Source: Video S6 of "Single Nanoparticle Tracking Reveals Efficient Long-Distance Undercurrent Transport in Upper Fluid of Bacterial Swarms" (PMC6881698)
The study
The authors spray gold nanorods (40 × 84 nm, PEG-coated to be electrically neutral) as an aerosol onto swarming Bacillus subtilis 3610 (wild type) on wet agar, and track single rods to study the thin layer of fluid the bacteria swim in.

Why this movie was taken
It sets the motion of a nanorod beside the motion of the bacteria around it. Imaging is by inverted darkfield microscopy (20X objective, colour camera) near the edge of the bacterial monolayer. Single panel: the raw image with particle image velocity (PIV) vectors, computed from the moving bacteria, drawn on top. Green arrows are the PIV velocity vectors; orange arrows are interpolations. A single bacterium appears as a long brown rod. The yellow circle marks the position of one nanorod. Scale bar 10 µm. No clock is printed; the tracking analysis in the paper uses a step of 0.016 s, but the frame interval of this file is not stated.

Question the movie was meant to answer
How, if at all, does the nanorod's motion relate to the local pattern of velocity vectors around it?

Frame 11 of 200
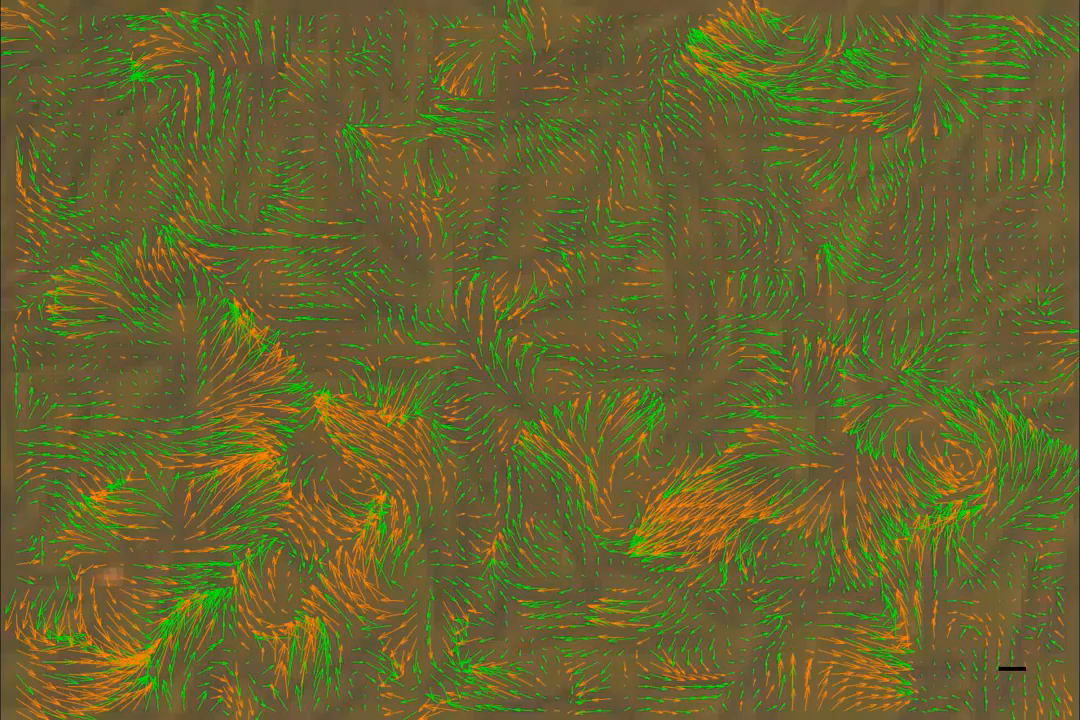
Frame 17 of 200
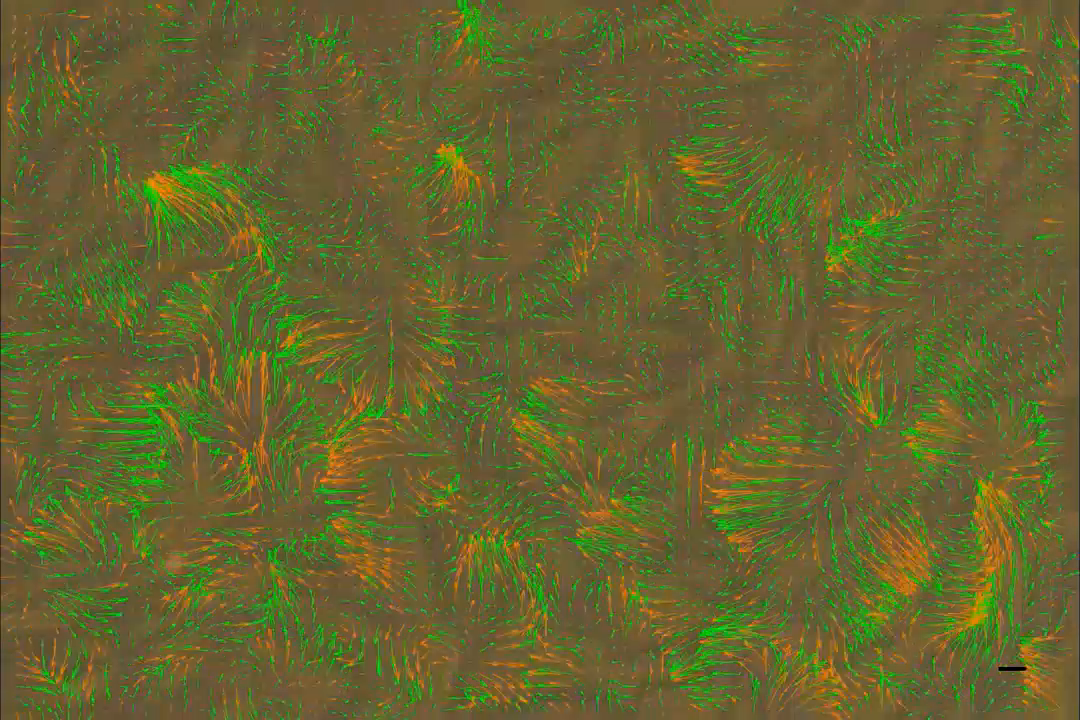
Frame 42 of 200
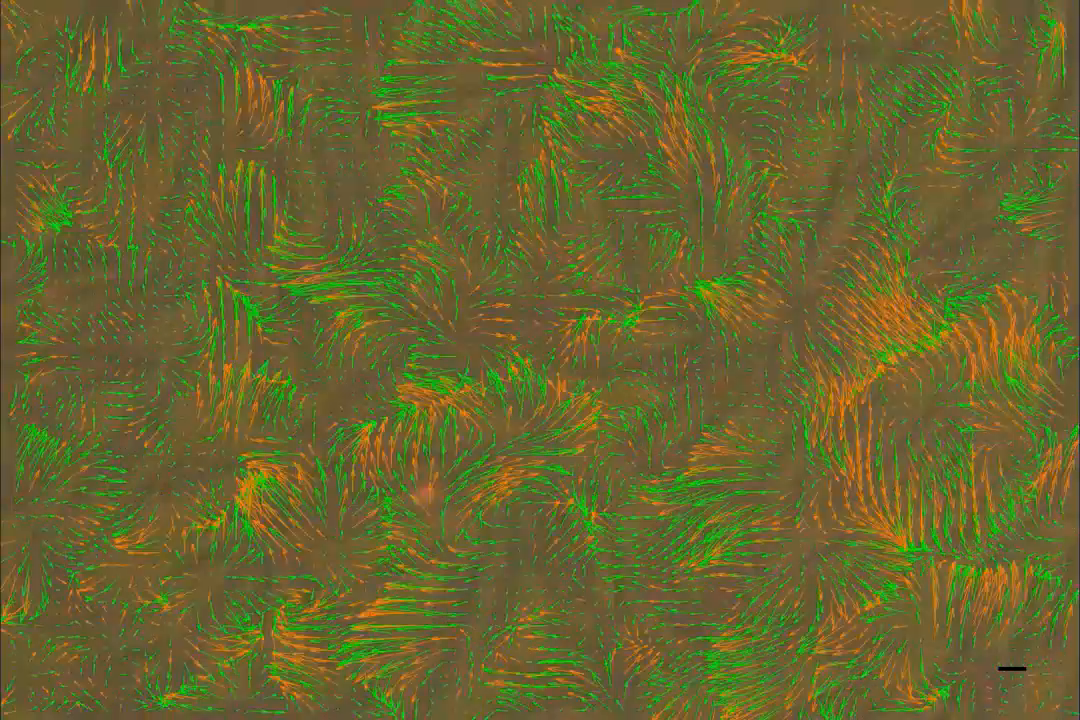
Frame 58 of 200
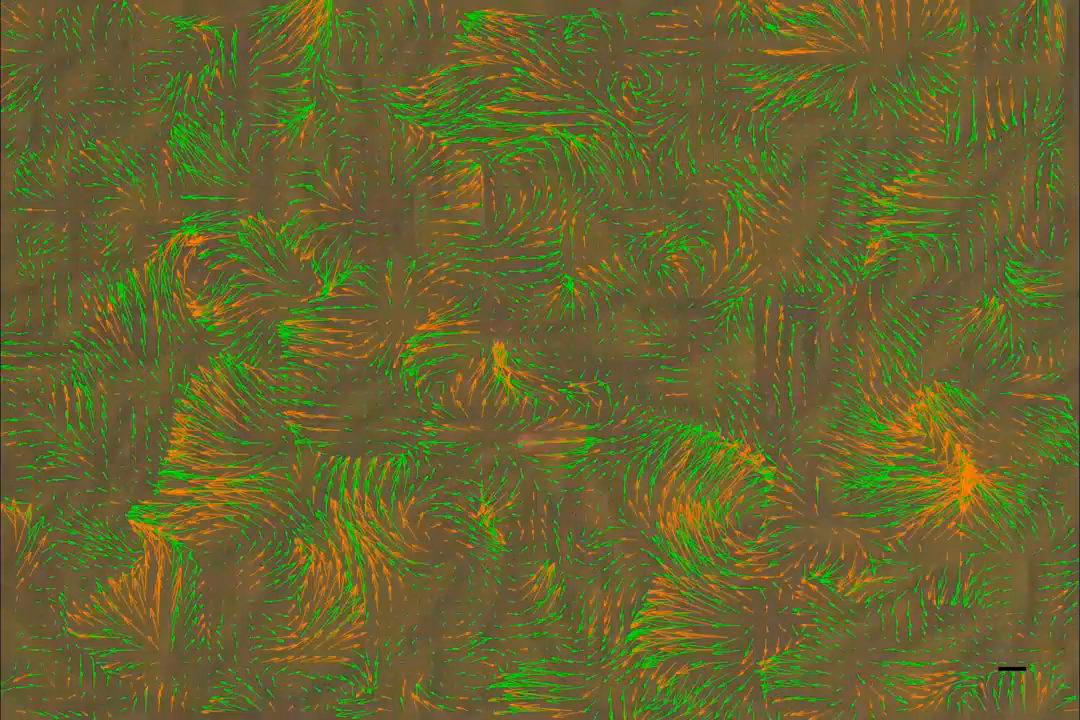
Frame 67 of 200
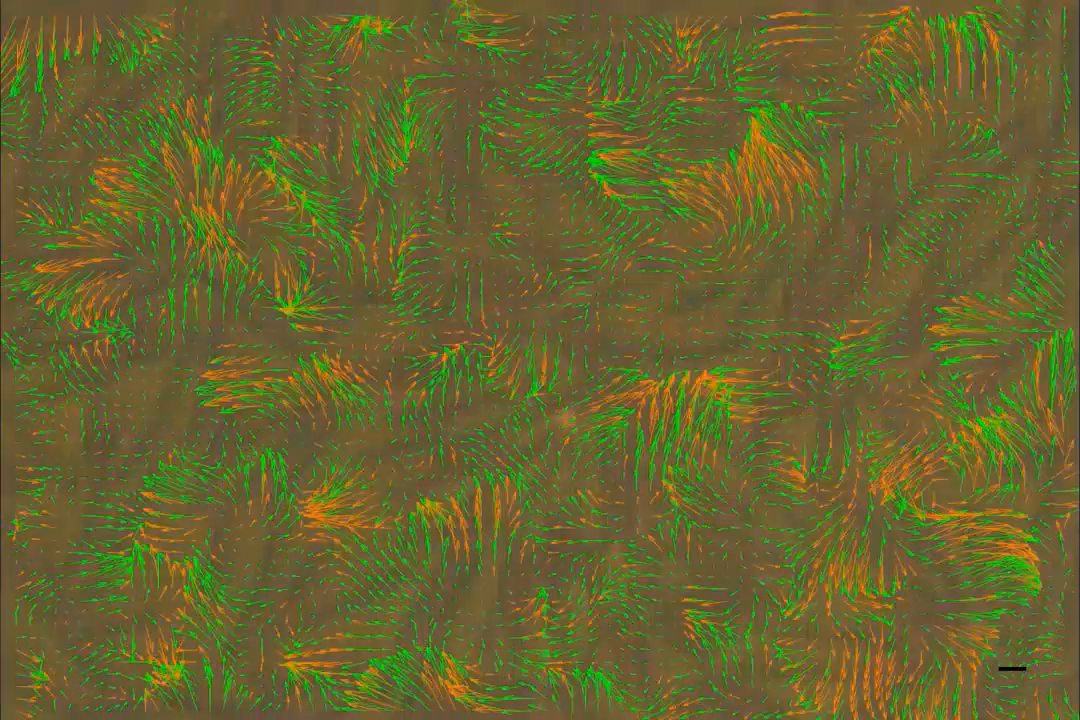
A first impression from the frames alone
The nanorod keeps its heading far longer than any cell raft beside it. Frames: the rod crosses most of the field with only gentle bends, while streams, fans and arches beside it appear and vanish within a few frames, sometimes between adjacent frames (17 to 18, 57 to 58). Established: without inertia, a passive rod cannot remember its heading, so something in the fluid must keep pushing it the same way. Inference: the rod may ride in fluid above or beside the cell layer that sums or outlasts many short flagellar pushes, or in a surfactant-, osmosis- or edge-driven film current. The local match recorded in the notes would then partly reflect a shared slow bias, not capture by individual rafts. Such a layer would carry secreted molecules much farther than one raft lasts.

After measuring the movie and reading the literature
Nanorod's long straight run, already reported
One gold nanorod does travel almost straight for 76 frames over a bacterial swarm while the cell groups beneath it keep changing, but the paper already reports this, and in the one companion movie where it could be tested most rods kept their heading for less time than the cell flow beneath them.

What could not be tested comes first. In the main movie the velocity vectors are too noisy to compare rod and cell memory along the path, so the cause of this one run stays open.

Swarming Bacillus subtilis stir a fluid film only micrometres thick. The finding says a gold nanorod in that film keeps its heading far longer than cell rafts beside it, and suggests a layer that sums many pushes, or a separate slow current.

The run is real: one rod moves 649 pixels between frames 11 and 87 with straightness 0.965, then lingers for about 45 frames. It is the straightest stretch; the median 76-frame window is 0.63. The rafts' abrupt change is largely measurement error: vorticity maps correlate 0.21 between neighbouring frames yet 0.19 two frames apart, then decline slowly. The surviving correlation, about 5-10 frames, is still shorter than the run. The scale bar implies implausible speeds at 60 frames per second.

In mmc2, where cells are sharp, 30 rod tracks could be compared with the cell flow below. Rod and cell velocities agree in 30 of 30 tracks, and in 29 of 30 after removing each track's mean, so the match is not only a slow shared bias. Rods remember longer than the local cell flow in just 10 of 30 tracks. UV-killed cells produce no run in the one rod available.

Several results go against the simple account that rods are carried by cell flow. Particles moved by the measured flow from the same starts remember more than real rods, 0.63 against 0.23 at ten frames, and added noise does not close the gap. Virtual runs of 30 um in 76 frames are rare, at most 0.8%. Only two mmc2 tracks exceed 76 frames, and none of their 16 windows is straight. Pooled memory differences include zero at several lags.

The best account remains a lucky flight in cell-made flow, at about 0.75. The paper already reports it: cluster time is about 0.2 s, yet particles 'keep their walking direction much longer than that'. All five figures were opened. They show a rod crossing cells and riding an aligned group for 0.45 s, the velocity memory and flights above the cells. Ariel and colleagues found the same contrast for individual cells. The summing layer is thus the authors' own reading; the independent current is unsupported. My only addition is the same-path comparison, limited to 30 tracks in one movie.

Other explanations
1) A separate slow film current (surfactant, osmosis or edge driven). For: this run is one constant drift; equal virtual runs are rare; track means share a slow part. Against: the same rod lingers for about 45 frames immediately afterwards; mean rod drift in mmc2 is about 0.5 px/frame against a median step of 4.7; the match survives mean subtraction in 29 of 30 tracks; the paper finds directions spread over all angles and slow diffusion after UV. Untested in the main movie. About 0.10.
2) Carriage by one persistent raft. For: Fig 1D shows a rod carried 8.64 um in 0.45 s by one aligned group, longer than the quoted 0.2 s. Against: the run would be nearly three times as long. About 0.07.
3) Attachment to one swimmer. For: cells make long straight walks. Against: the rod layer is 2.24 +/- 0.16 um above the cells and Fig 1C shows a rod crossing cells. About 0.05.
4) Tracking artefact. Against: blob and circle agree with the track. About 0.03.
Vector error explains much of the contrast, but not the run.

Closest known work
PMC6881698 (opened, source; nearest): same observation, same place above the cells, same summed short pushes; differs only in attributing it to cell-made vortices and not an independent film current. Left as new: only my same-path memory comparison in 30 mmc2 tracks, which goes against the finding.
PMC4598630 (opened, passages; Ariel 2015): labelled B. subtilis cells stay super-diffusive over times and lengths considerably larger than jets and vortices of about 0.2 s and 10 um; same contrast, for cells and not nanorods.
PMC4613199 (opened, passages): bead PIV of film flow in B. subtilis swarms; no comparison with rafts.
PMC9145994 (search abstract only): superdiffusive tracers in confined bacterial turbulence.

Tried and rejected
A first nearest-blob tracker lost the rod after about frame 140 and was replaced by a best-path search. Recomputing flow in the main movie failed; in mmc2 a known shift of (3,-5) px was recovered as (2.89,-4.78). The idea that localisation noise alone explains the rods' short memory was tested and failed. One script failed on a syntax error and its work was done in a check. Be'er and Harshey 2011 was not returned by search, so was not read. Not run: rod height by focus, motors stopped with film intact, long rod tracks in mmc3.

